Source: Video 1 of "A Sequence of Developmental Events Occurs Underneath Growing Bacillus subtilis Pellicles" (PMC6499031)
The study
The authors grow pellicles (floating biofilms at the air-liquid interface) of B. subtilis NCIB 3610 in rectangular glass cuvettes of MSGg medium at 23°C. They film from the side, over days, the liquid under the opaque pellicle, and compare wild-type with mutants in swimming, chemotaxis or matrix production.

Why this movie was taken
It is the paper's only supplementary video. It opens with a title card and ends with three labelled cuvettes side by side: wild-type, swimming mutant, chemotaxis mutant. Which mutants are shown is not stated (the paper uses Δhag and ΔmotAB for swimming, ΔcheA and ΔcheY for chemotaxis). There is no fluorescent marker in the views described here. Whole-cuvette views are probably shown with the previous frame subtracted, so brightness would mark change, not density; this is inferred from the figures. Close-ups, if present, may use a 473 nm laser sheet (about 5 mm across, 3 mm deep). Cuvettes were imaged every 10 min; playback timing and scale in the movie are unknown.

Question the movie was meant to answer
What do bacteria in the liquid and at the surface do over time, and does this depend on swimming or chemotaxis?

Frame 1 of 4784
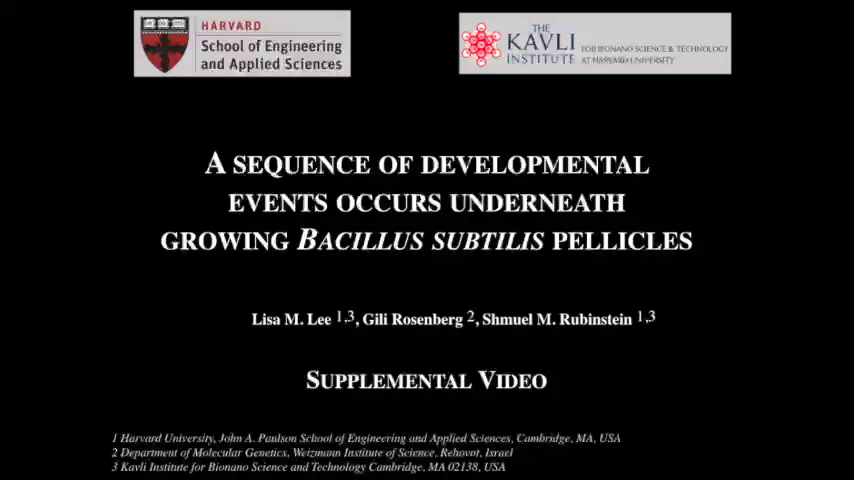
The system is a culture of *Bacillus subtilis* building a pellicle, a biofilm that floats where the liquid medium meets air. From other work, cells start as short rods that swim with rotating flagella, built from the filament protein Hag and driven by the MotA/MotB stator. Chemoreceptors signal through the kinase CheA and its partner CheY to bias swimming along gradients. As the cells respire, they can use up dissolved oxygen faster than it diffuses down from the surface, so aerotaxis should draw swimmers upward. Many cells then repress motility genes and switch on matrix genes, and the resulting chains are bound together by exopolysaccharide and TasA fibres, with the hydrophobin BslA coating the surface.

The experiment watches the liquid beneath this opaque layer, where swimmers, non-motile cells and shed material may coexist. Comparing wild type with swimming and chemotaxis mutants asks which events need propulsion, which need directed movement, and which need only growth, buoyancy or sinking.

No living culture is visible yet: this frame is a title card, so it gives no evidence of cell density, motility or pellicle stage. Its title does state the authors' claim, that a sequence of developmental events occurs underneath growing pellicles, which the coming frames must support.

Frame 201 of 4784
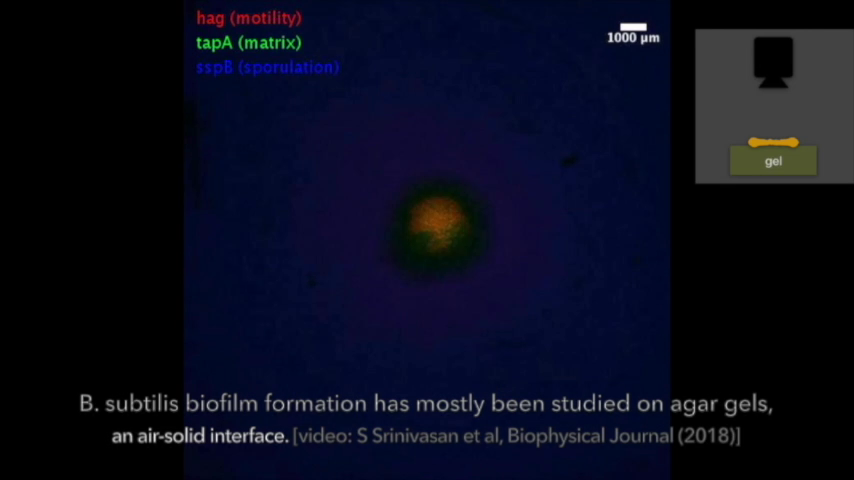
The system shown is now a *B. subtilis* colony on an agar gel, borrowed from Srinivasan et al. (2018) for comparison and, unlike the cuvette views, carrying three reporters. The hag (motility) and tapA (matrix) signals overlap in a core roughly 2 mm wide, with a fainter, mostly tapA rim. At this scale the overlap probably means motile and matrix-producing cells are intermixed, not that single cells express both: in other work, the SinR–SlrR switch makes these states largely exclusive. The weak sspB-channel signal spreads over bare gel, so it looks like background and is not evidence of sporulation. The small colony and strong hag signal suggest an early stage, though the clip may still be fading in.

On gel, cells stay near where they grow, drawing nutrients from below and oxygen from above. A pellicle instead sits over liquid where cells can swim or sink, which is the gap this study addresses. No pellicle is visible yet.

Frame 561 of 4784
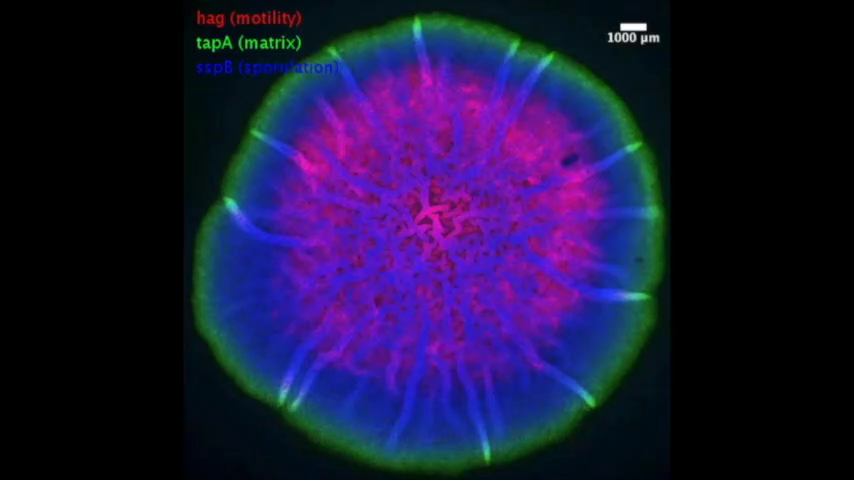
The colony sorts its cell states by position and age as it spreads to about 18 mm across, fastest early on. The tapA reporter first lights up almost throughout, then fades inside and persists as a rim about 1 mm wide that travels with the edge. Behind it, sspB takes over, so this signal now does report sporulation. Cells at the edge probably still grow on fresh nutrients, while starvation behind them raises phosphorylated Spo0A from matrix-inducing to sporulation-inducing levels.

The film also buckles into radial wrinkles, a sign of a cohesive sheet growing under compression. Their tips look tapA-rich at the rim, perhaps partly because folds stack more cells.

Less expectedly, hag signal, long confined to the centre, later spreads outward between the wrinkles over about two-thirds of the diameter. This could be renewed motility expression, or stable reporter and autofluorescence; it does not show swimming. Display scaling seems to change, so pattern is safer than brightness.

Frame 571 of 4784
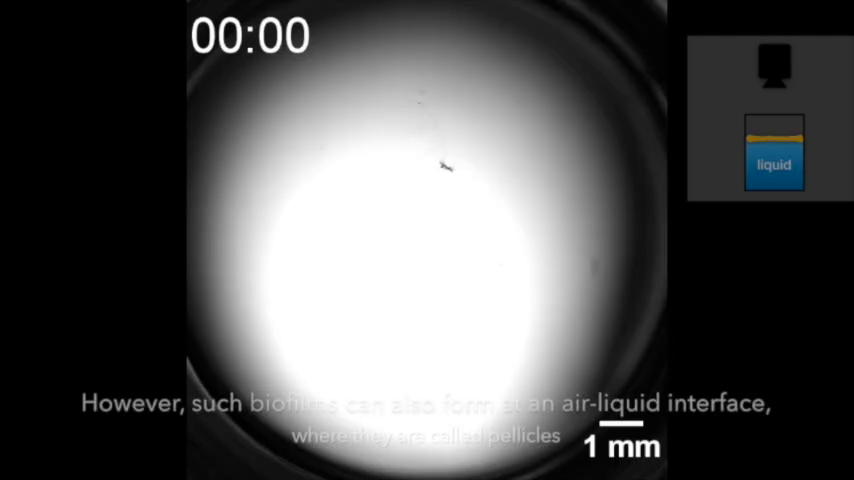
The movie now leaves the colony for a separate culture: a liquid medium about 11 mm across, seen from above at its clock's 00:00, before any pellicle is visible. No wrinkles or opaque film cross the surface. Cells, if already inoculated, are presumably sparse and dispersed as single rods or short chains, too small to resolve here. The centre is saturated, however, so a thin film or slight turbidity could go unseen. The one dark fragment, roughly 0.3 mm long, is far too large to be a cell and is probably debris or a clump.

This geometry changes the problem for the bacteria. On agar, nutrients came from below and the gel held cells in place; here nutrients are dissolved throughout and oxygen enters through the surface, so cells must reach that surface by swimming, growth or fluid flow. A view from above should show when the film closes and wrinkles, but not what happens in the liquid below.

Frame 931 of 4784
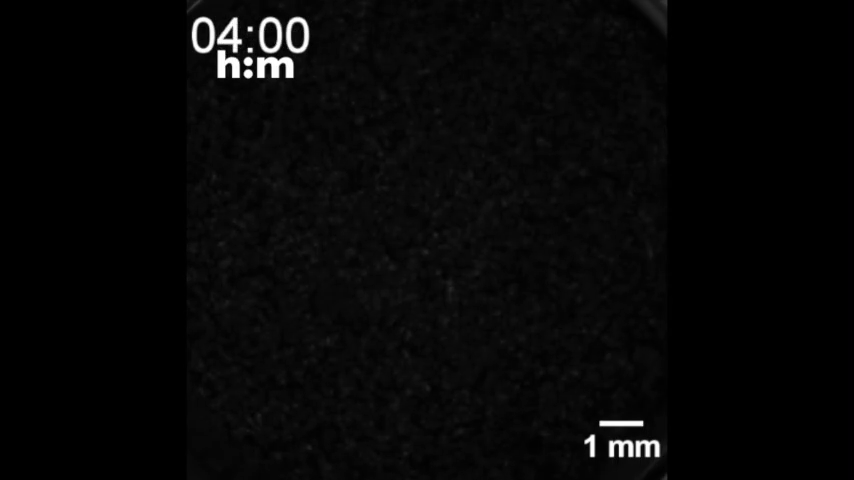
The bacteria build a nearly opaque layer within about four hours on this clock, whose zero may not be inoculation, and for part of that time the liquid beneath still moves. Faint threads, probably chains of unseparated cells, are visible by 00:45–00:55. From about 01:10 small tufts dot the field, and they broaden into patches roughly in place, as expected if daughter cells stay attached. Between 01:00 and 01:50 soft dark bands cross the dish and take a new course every few minutes while the tufts hold still. These are probably denser sheets of cells carried by flow below a surface layer that is already setting.

The dark fragment fits this: it drifts over 3 mm between 00:45 and 01:00, then almost stops by 01:10, so the surface is probably becoming a cohesive, matrix-bound sheet, though convection may simply have eased. A diffuse patch later surrounds it, so it may have been a cell clump rather than debris.

Between 02:05 and 02:40 a fine grain fills the gaps and patch contrast fades, so the film probably closes by growth everywhere rather than spreading from one site. By 04:00 little light passes, and the texture coarsens to roughly 0.2 mm. This could be thickness variation or incipient buckling; clear wrinkles are absent. Turbid liquid below may also block light, which a top view cannot separate.

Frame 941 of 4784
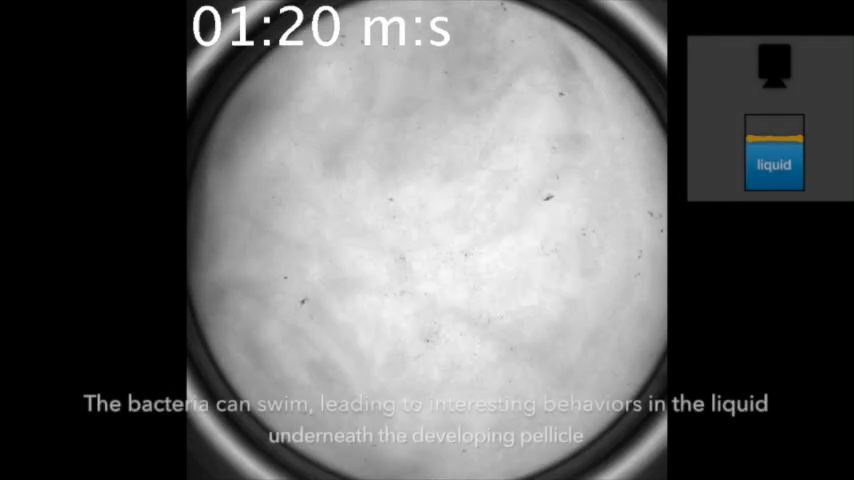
The nearly opaque pellicle shows no clear change up to 04:05, so its last texture was not advancing quickly. The movie then cuts to a clearer culture, again viewed from above, in which the bacteria seem unevenly spread through the liquid. Diffuse darker bands and clouds, millimetres wide if the magnification is unchanged, probably mark denser cell suspensions that scatter more light. Small dark specks, some in loose groups, could be early surface clumps or debris; no closed film hides the liquid.

The clock now counts minutes and seconds, so rearrangements from one view to the next would mostly reflect transport rather than growth. In other work, B. subtilis swims up oxygen gradients and collects at the surface, and the crowded, denser upper layer then sinks, a process called bioconvection (PMC9005697). Such plumes could stir oxygen and cells downward before the pellicle closes. The caption credits swimming, but this single view shows no motion: thermal convection, a faint film or uneven lighting could give similar bands.

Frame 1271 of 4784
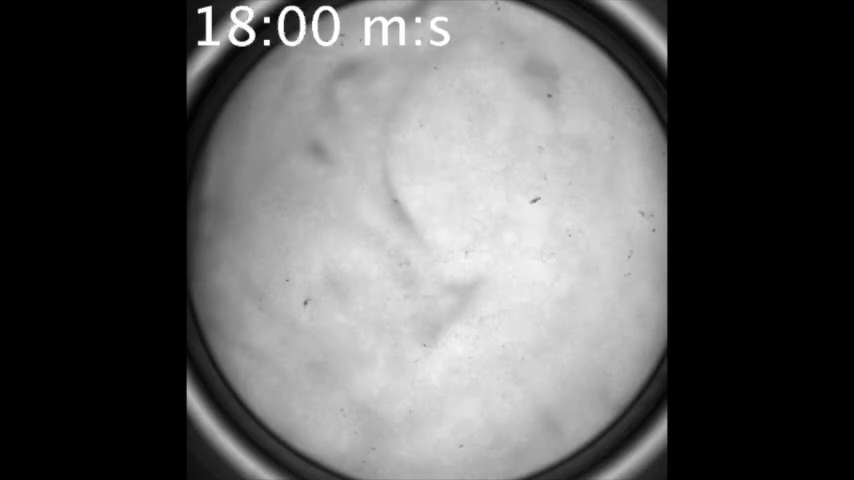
The swimming-phase culture keeps reorganizing beneath a nearly fixed layer of specks, and its dense sheets at times join into a network. Broad clouds give way to sharp dark curves a few tenths of a millimetre wide. Between about 27 and 35 minutes three of them meet in a Y-shaped junction; the junction slides a short way, one arm dissolves, and the other two become a single line across most of the dish by 38:40. An arch follows at 52:00, then a short hook with isolated patches. Junctions of this kind are what descending curtains between neighbouring convection cells look like from above.

Individual curves last roughly ten minutes, while the largest speck shifts only about 0.1–0.3 mm. The curves are therefore probably cell-dense sheets or plumes carried by flow in the liquid, not wrinkles or growing film. From other work, random swimming would blur so thin a band within minutes, so something must keep concentrating cells. Upward aerotaxis followed by sinking of the crowded layer could do this, though thermal convection remains possible without a non-swimming control.

The clock rolls over after an hour, so about 77 minutes pass, long enough for some growth; still, no opaque pellicle closes.

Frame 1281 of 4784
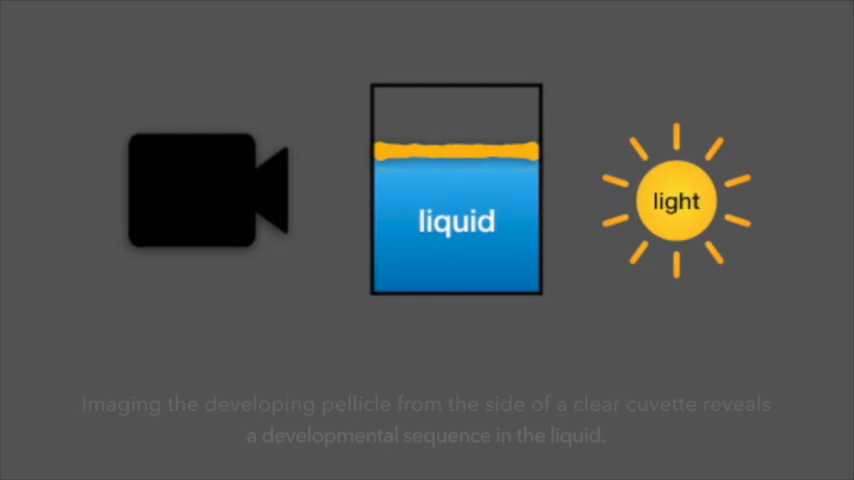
No living culture is shown here: the swimming-phase dish has given way to a drawing of a pellicle floating on liquid in a clear cuvette, so nothing new is learned about the cells. The drawing does change which biology can be tested. For these bacteria the vertical axis matters most, because oxygen enters at the top, gravity pulls dense cells and clumps down, and swimmers guided by aerotaxis should climb between the two. From above, those layers overlap, so the curved bands could not be placed at the surface or in the liquid. From the side, sinking plumes, a depleted zone under the pellicle, or sediment at the floor should separate.

The camera faces the light through the liquid, so denser suspensions should block or scatter more of it, unless frames are subtracted to show change. The caption's "developmental sequence" remains a claim: changes in the liquid could also reflect respiration, settling or convection, which the mutants may help distinguish.

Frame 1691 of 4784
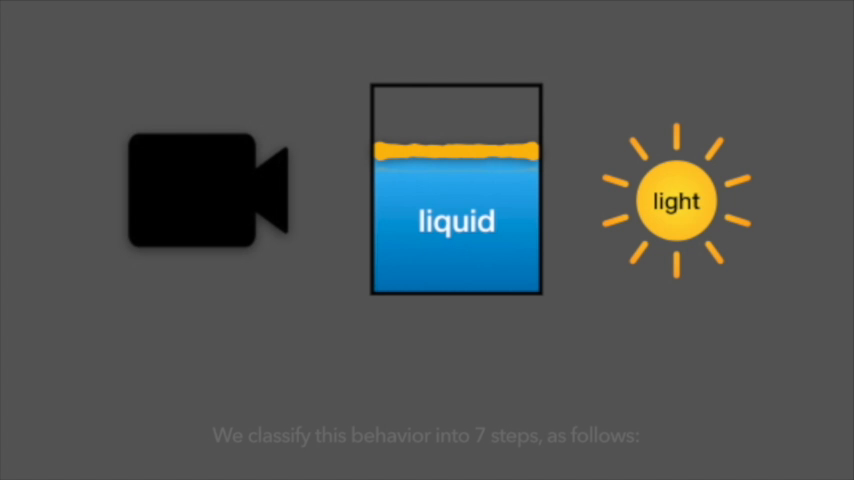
The culture still cannot be observed: the drawing of the pellicle over liquid does not change, and only the caption does, now saying that the authors sort the behaviour into seven steps. That is their classification, not yet evidence of seven distinct cell states. Gradual growth, respiration and matrix production can still give abrupt steps in the liquid, for instance when oxygen runs out or a dense layer becomes unstable and sinks.

Speed should help tell the causes apart. By rough estimates from other work, a single non-motile cell sinks only about a centimetre per day, and oxygen needs many hours to diffuse that far. Plumes or sinking clumps can cross the same depth in minutes, so cuvette images taken every 10 minutes may catch their results rather than their motion. A step lost in both mutant types would point to effective swimming, one lost only in the swimming mutants to movement that need not be directed, and one kept in both to growth, settling or matrix.

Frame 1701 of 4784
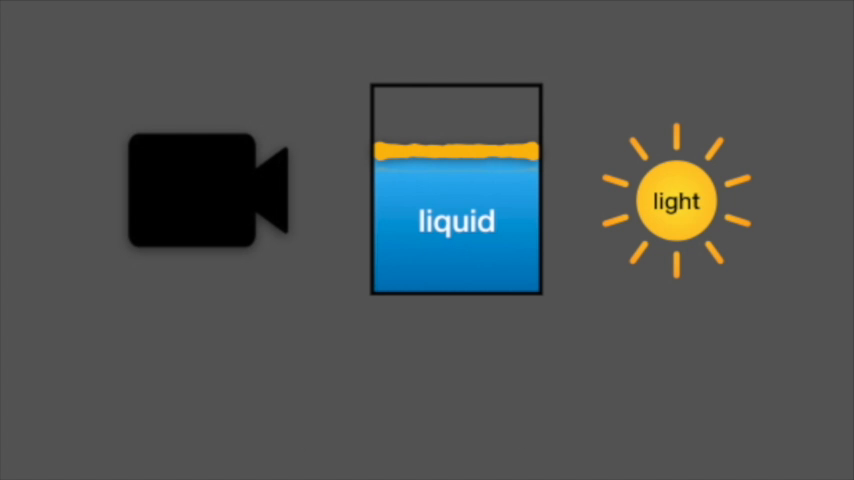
The bacteria remain unobserved: the drawing of pellicle over liquid is unchanged and only the caption about seven steps fades out, so nothing is learned about growth, swimming or sinking, and no time in the culture can be assigned to this interval.

The mutant comparison will need care on one point. In other work on B. subtilis, phosphorylated CheY promotes smooth runs, so cells lacking CheA or CheY tumble almost constantly. Such mutants still have working flagella but travel poorly, and could fail to climb toward oxygen because they lack direction, because they cover little distance, or both. The swimming mutants lack propulsion altogether.

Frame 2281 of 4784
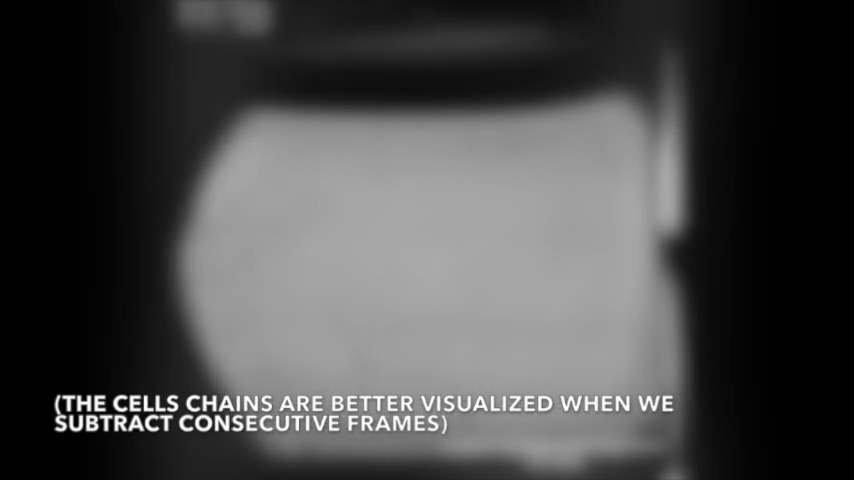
The bacteria are now seen from the side, in liquid about 16 mm deep and 22 mm wide, and appear to be in a slow early growth phase. The liquid stays clear and does not dim for about the first five hours, then dims almost evenly by about a tenth by 10:44. That delayed, accelerating course fits dispersed cells multiplying and scattering more light better than steady lamp drift. No plume, depleted layer or pellicle appears; the unchanging dark surface band is probably mostly meniscus.

The caption names cell chains and clusters, but I cannot resolve them. The conspicuous curved outlines hold their position throughout, so they are probably marks on the glass. Two round spots about 0.5 mm across are steady for some three hours, then shrink together in place and are gone by 09:13. They are probably gas bubbles dissolving, which would fit respiring cells drawing oxygen out of the liquid, though capillary pressure or a temperature change could do the same.

From other work, growing cultures mix swimmers with chains whose cells, with the motility regulator SigD off, make too little autolysin to separate. Subtracting frames, as the caption proposes, would cancel fixed marks and reveal drifting chains; the final blur is only the transition.

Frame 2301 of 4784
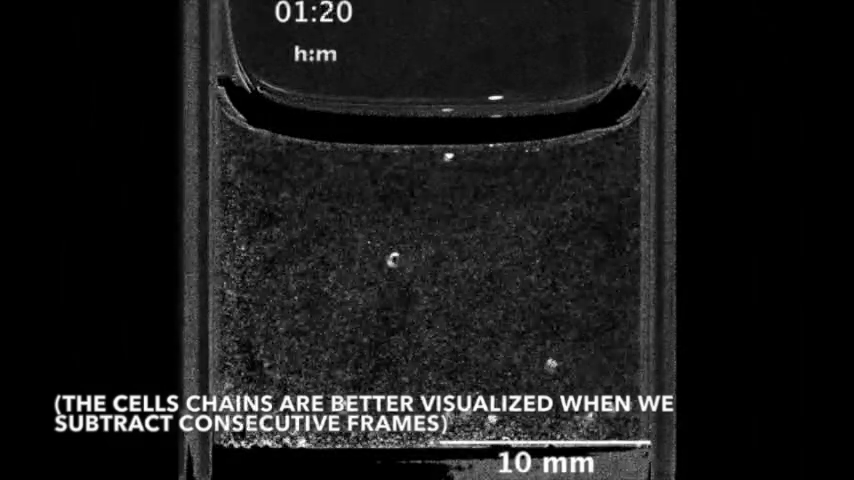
A culture near the start of its run now shows motion throughout its liquid, probably cell chains and small clusters shifting between exposures while no pellicle is visible. The clock is back at 01:00–01:20, and this looks like a separate cuvette of similar age rather than the previous one replayed: both side walls are in view about 20 mm apart, and the bubbles and meniscus differ. If each frame has had its predecessor subtracted, the fine grain reports objects that moved, not how many cells there are. It is weaker high in the liquid and stronger lower down and along the floor. That gradient suggests material gathering and being jostled there, beyond what camera noise would give.

A lone cell should sink less than a millimetre in this time, so floor activity this early points to faster-sinking chains or clumps, perhaps carried over from the inoculum, though convection or uneven lighting could contribute. Single swimmers are too small to identify. Three larger spots stay in place without cancelling, one of them ring-like, so they are probably bubbles changing size.

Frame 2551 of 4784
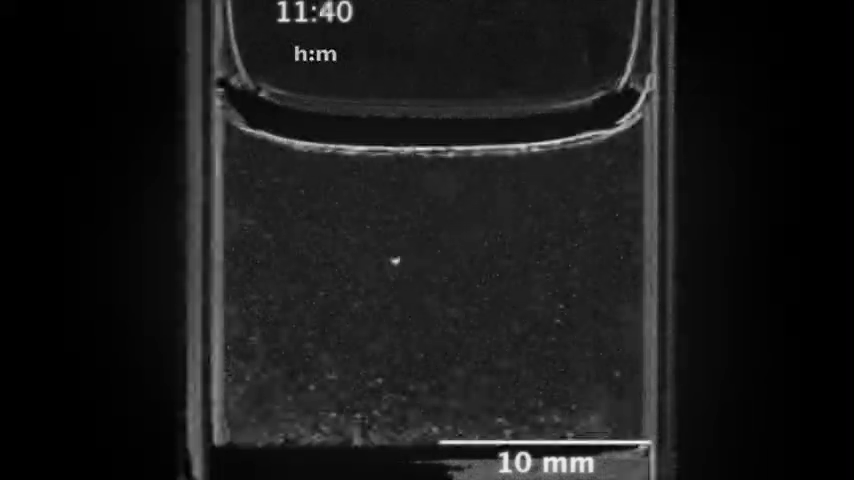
The chains and clusters pass through a transient phase: they become prominent throughout the liquid, then largely disappear as discrete moving objects. Moving specks multiply from 01:20 to a maximum near 04:00–04:40, filling nearly the whole depth, and each also grows, roughly doubling in area by about 05:00. Growing cells that fail to separate, making longer chains and clumps, would explain this. After about 05:00 the specks thin steadily, and by 11:20 about one in twenty remains.

The upper liquid empties first: by 08:40 about an eighth of its peak number is left near the surface, against more than a quarter near the floor. Sinking therefore probably contributes, although no sharp clearing front descends. Chains probably also separate into swimmers too small to resolve, as when SigD restores autolysin in other work. Death is a weaker explanation, since the earlier unsubtracted cuvette was dimming, not clearing, at these ages. Settled material that stops moving would cancel, and rising turbidity could hide chains. The surface line flickers from frame to frame; a few discrete spots along it by 11:20 could be early surface clusters, but no pellicle can be claimed.

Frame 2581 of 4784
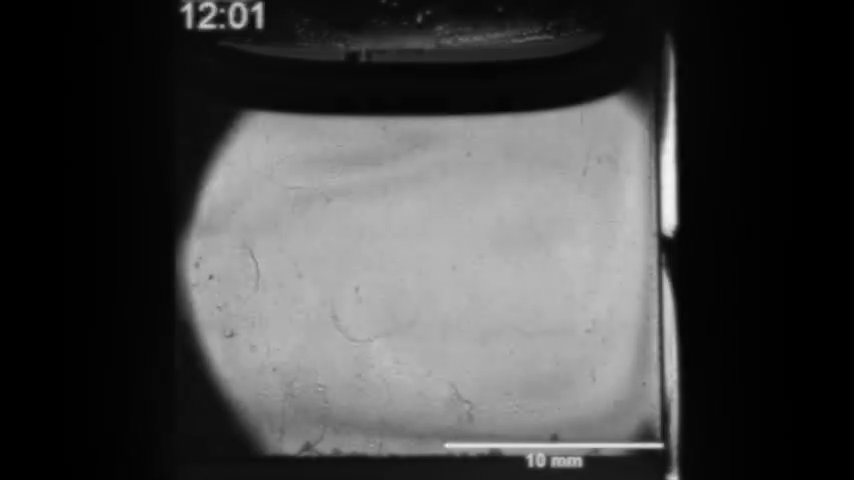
The culture may be entering a collective swimming phase, with cells becoming unevenly distributed in the liquid. At 12:01 the unsubtracted view returns to the first cuvette, recognizable by its curved glass marks, and soft, slanting dark bands now lie about 1–4 mm below the surface and run for many millimetres, where earlier this liquid only dimmed evenly. A further band follows the nearer side wall down most of the depth. Swimmers too small to resolve could form such bands if they gather toward oxygen and the crowded layer then sinks and shears, as in bioconvection. The pattern looks like a single large circulation, with sheets stretched along the top and down one wall, so thermal flow could be supplying some of the stirring. With one instant sharp, neither motion nor a need for swimming is shown yet.

In the subtracted cuvette, the last frames show few moving specks, most of them in the lower two-thirds. That pattern favours some sinking alongside any separation into single cells. No pellicle can be distinguished from the dark meniscus.

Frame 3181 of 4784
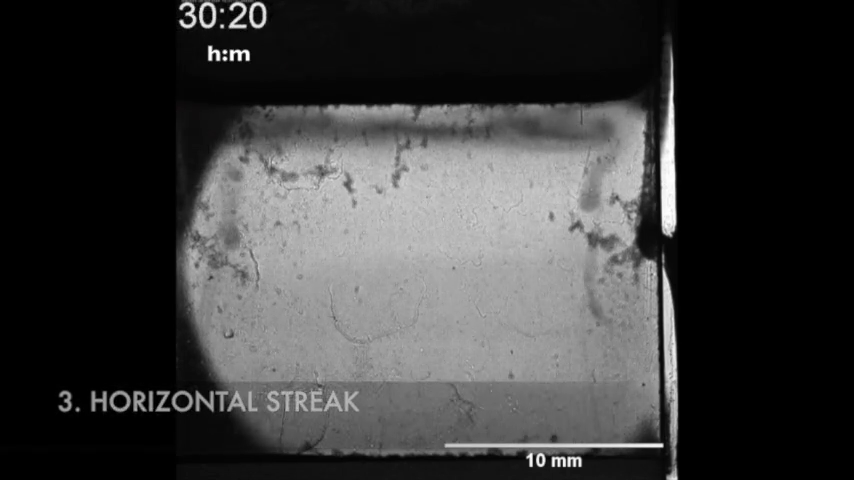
The swimmers' distribution shifts from circulating streaks to a layered column. From 12:22 until about 26 h, dark cell-dense sheets curve steeply through most of the depth, redrawn from view to view, as expected if crowded swimmers sink and a large circulation shears them; thermal convection could help. Early in this phase, between about 12:20 and 14:35, the meniscus becomes shallower, from 2.5 to 2.2 mm, its lower edge rising while its upper edge dips slightly. Evaporation would lower both edges, so surface tension or wetting has probably changed, perhaps as surfactin accumulates. A pellicle then creeps up the wall above the meniscus, unmistakably by 23:20. Patches fixed near both sides, probably biofilm on the glass, appear from about 16:30 and darken, and a thick mass on the nearer wall slides down about 1.4 mm between 21:42 and 30:34.

At 26:36–26:57 a dark band forms about 1 mm below the surface. The clear zone under it ends at a domed turbid layer about 4 mm down; this edge deepens to nearly 7 mm by about 29 h, then stalls and fades. Swimmers have probably gathered in the band by aerotaxis, emptying the zone below, while cells beneath the edge may be oxygen-starved and immotile. By 29:17 plumes with rounded heads and thin stalks already fall from the band near both sides. The need for swimming remains untested.

